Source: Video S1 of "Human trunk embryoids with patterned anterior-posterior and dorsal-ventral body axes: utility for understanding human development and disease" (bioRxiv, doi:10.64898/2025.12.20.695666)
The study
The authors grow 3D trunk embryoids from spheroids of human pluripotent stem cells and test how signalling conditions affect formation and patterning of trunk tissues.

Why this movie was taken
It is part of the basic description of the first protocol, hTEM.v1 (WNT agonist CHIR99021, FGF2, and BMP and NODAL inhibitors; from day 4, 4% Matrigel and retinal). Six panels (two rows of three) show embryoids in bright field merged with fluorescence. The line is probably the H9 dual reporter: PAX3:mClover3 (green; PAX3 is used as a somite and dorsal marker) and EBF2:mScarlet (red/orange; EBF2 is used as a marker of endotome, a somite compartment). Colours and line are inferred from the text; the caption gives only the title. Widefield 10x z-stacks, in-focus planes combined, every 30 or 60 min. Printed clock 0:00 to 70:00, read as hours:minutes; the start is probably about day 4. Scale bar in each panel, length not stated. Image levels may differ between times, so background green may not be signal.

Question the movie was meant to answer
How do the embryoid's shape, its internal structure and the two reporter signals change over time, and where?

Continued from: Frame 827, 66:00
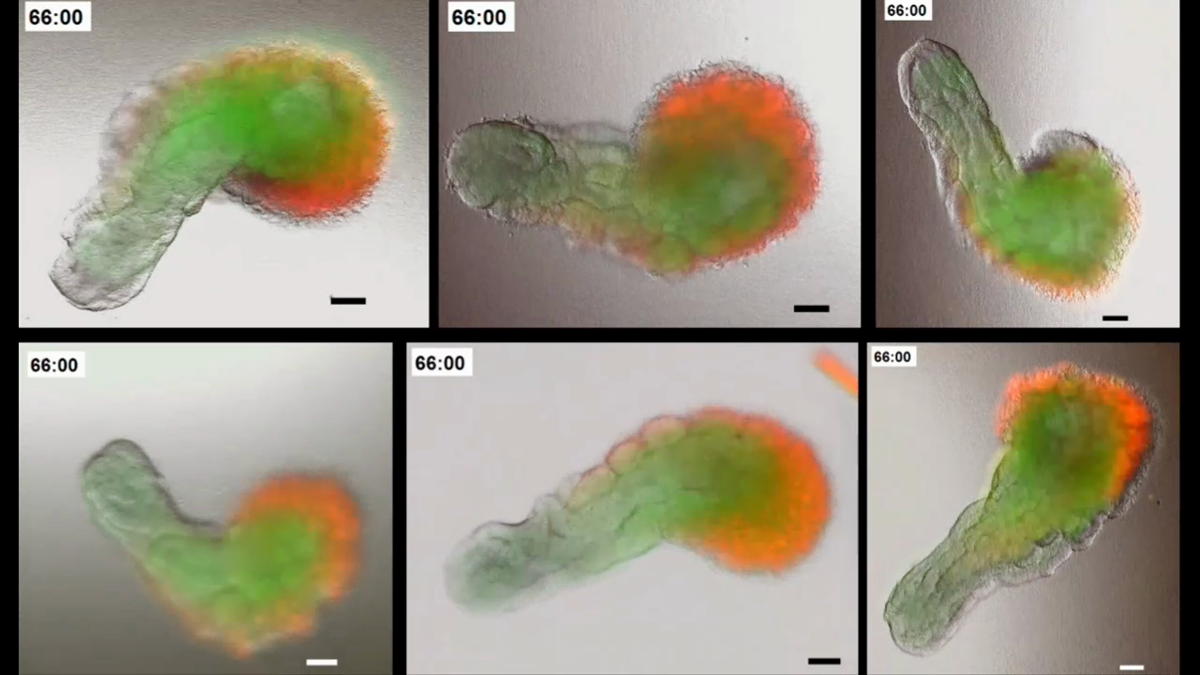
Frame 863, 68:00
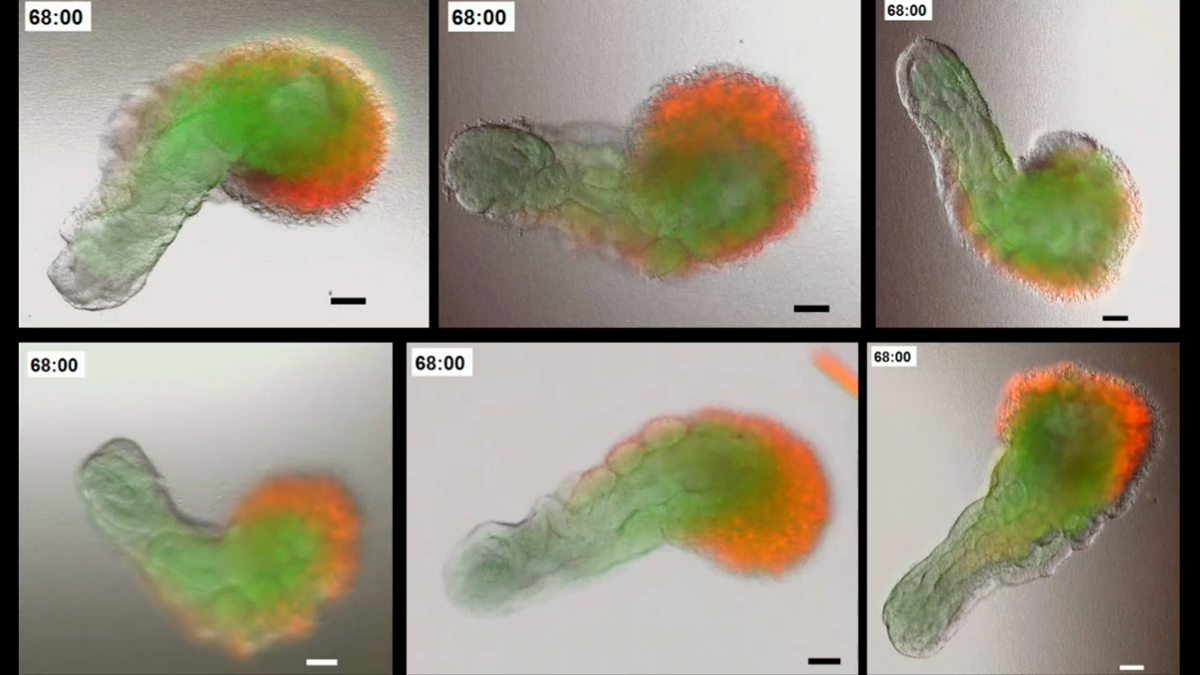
The embryoids change little in these two hours: the EBF2 cap and PAX3 domain keep their extent and brightness, so the outer and inner bulky tissues keep their separate identities. The flanks are equally stable. In the lower middle embryoid, the lobes nearest the bulky end keep nearly closed, rounded outlines with EBF2 reporter along their outer edges, which favours stable somite-like blocks over passing folds.

The lower right embryoid shows a conspicuous round outline just inside one flank, where the stalk joins its body, among several smaller rounded outlines in the same region. They could be epithelial blocks or vesicles; their grouping is more suggestive than one outline would be, but they form no clear single row. The lower left bulky end keeps its rounded PAX3-positive units, with EBF2 along the scalloped margin outside them.

The PAX3-positive bud on the upper middle embryoid is still round, so it is a stable structure. Both right-hand tips advance by small steps and stay free of EBF2 signal, so slow extension goes on there, while the left-hand tips add almost nothing.

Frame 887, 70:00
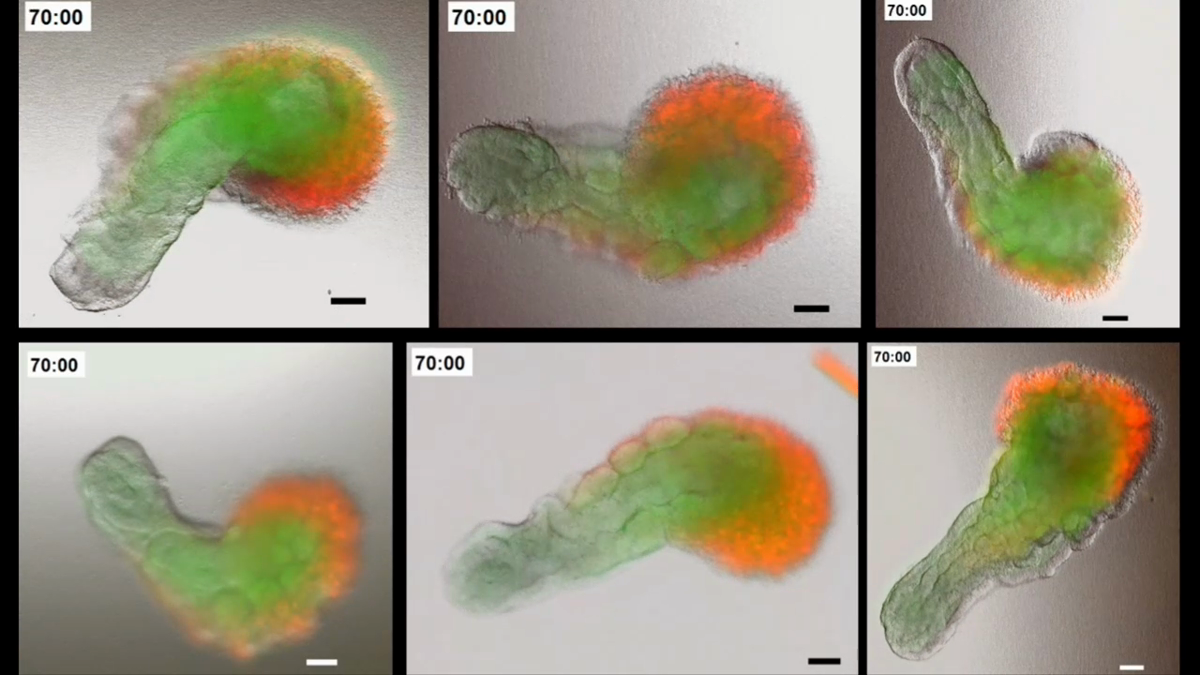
The embryoids end the movie with no clear change of fate over these two hours. Most tips shift by tiny amounts that cannot be told from drift, but both right-hand ones take another small step of the size they have kept for the past day, so their growth has not visibly stopped. The EBF2 cap still surrounds the PAX3-expressing bulky tissue, and the tips remain free of EBF2 signal.

In the lower middle embryoid, the flank lobes keep their places, closed outlines and EBF2-tinged outer edges, consistent with stable somite-like blocks. Rounded PAX3-positive units in the lower left bulky end and rounded outlines at the lower right stalk base also remain.

Overall, the embryoids lengthen from one end while the opposite end switches on PAX3 and then EBF2, mainly at its surface and more weakly along the stalk flanks, with PAX3 later reaching into the stalks. EBF2 does not replace PAX3 across the tissue. It may do so locally at the upper left underside, where PAX3 reporter fell as EBF2 rose, but overlapping depth leaves open whether single cells switch. Endotome identity and true segmentation also remain unproven here.

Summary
The embryoids behave as self-organising trunk tissue that grows at one end while maturing at the other. WNT and FGF signalling probably sustain immature cells in the narrow stalk, while retinal-derived retinoic acid and matrix favour differentiation, but the movie shows no progenitor or signalling marker. In related human trunk-like structures, both Matrigel and retinal are needed for organised somites (PMC12717004). At 0:00 all six were already asymmetric. By 20:00 the stalks had lengthened and slimmed, and PAX3 reporter had built up in the bulky ends. EBF2 reporter appeared as a faint rim around 28:00, was convincing in most embryoids by 34:00–40:00, and formed a strong outer cap in most by 54:00, with the upper right one weaker. Weaker EBF2 also spread along stalk flanks, from 28:00–34:00 in the lower middle and lower right embryoids. PAX3 persisted inside the cap and, mostly after 44:00, reached farther into several stalks. Apparent PAX3 pauses at 24:00, 30:00, 38:00 and 52:00 are imaging shifts, since unconnected embryoids dim together. Flank lobes were regular by 48:00 in the lower middle embryoid. Extension was fastest before about 20:00; later it nearly stopped in some embryoids but continued steadily in both right-hand ones. EBF2 was probably still rising slowly after 60:00, when PAX3 had nearly levelled off.

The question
The movie answers this partly. Shape and reporter position are clear: embryoids elongate at the narrow end (0:00 against 20:00 and 70:00), PAX3 fills the bulky end (20:00), and EBF2 follows in its outer layer and along the flanks (38:00, 54:00), leaving the tips free of EBF2 signal. Exact intensities are uncertain because image levels shift. Internal structure is less clear. Long boundaries, a row of rounded flank lobes in the lower middle embryoid, rounded PAX3-positive units in the lower left one and rounded outlines at the lower right stalk base (54:00–70:00) suggest tissue layers and somite-like blocks, but combined focal planes hide depth and no borders clearly cross the tissue. The movie cannot establish endotome identity, PAX3-to-EBF2 switching in single cells, or true segmentation.

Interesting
1. EBF2 is strongest in an outer shell around PAX3-positive tissue. Surface cells may receive more matrix or retinal, or cell types may sort outward. Under the upper left bulky end, PAX3 reporter falls by about two thirds between 48:00 and 70:00 while EBF2 rises by about half, yet in the lower middle cap PAX3 holds as EBF2 rises, so replacement is local at most and tissue movement could mimic it. I am confident of the shell in projection, not the cause. Confocal sections, lineage tracing of PAX3-positive cells, and altered Matrigel or retinal exposure would test this.

2. The lower middle embryoid keeps its row of flank lobes from 48:00, with EBF2 signal at their outer edges, strongest nearest the bulky end. Somites may mature there in sequence, and the rounded units in the lower left embryoid may be the same tissue seen from another side. I am confident the lobes are stable, but less sure they are somites. MEOX1 or TCF15 staining, epithelial polarity markers and a segmentation-clock reporter such as HES7 would test this.

3. The upper right embryoid has the weakest EBF2 signal, peaking at about two thirds of that in its neighbours at 70:00, although the band along its convex side is by then continuous and its stalk lengthens steadily throughout. Elongation and late maturation may be partly independent. My confidence is low, given one embryoid, a bright background and uncertain levels, and because the lower right embryoid both extends steadily and expresses EBF2 strongly. Measuring length and EBF2 across many embryoids, sorted by starting size and shape, would test this.

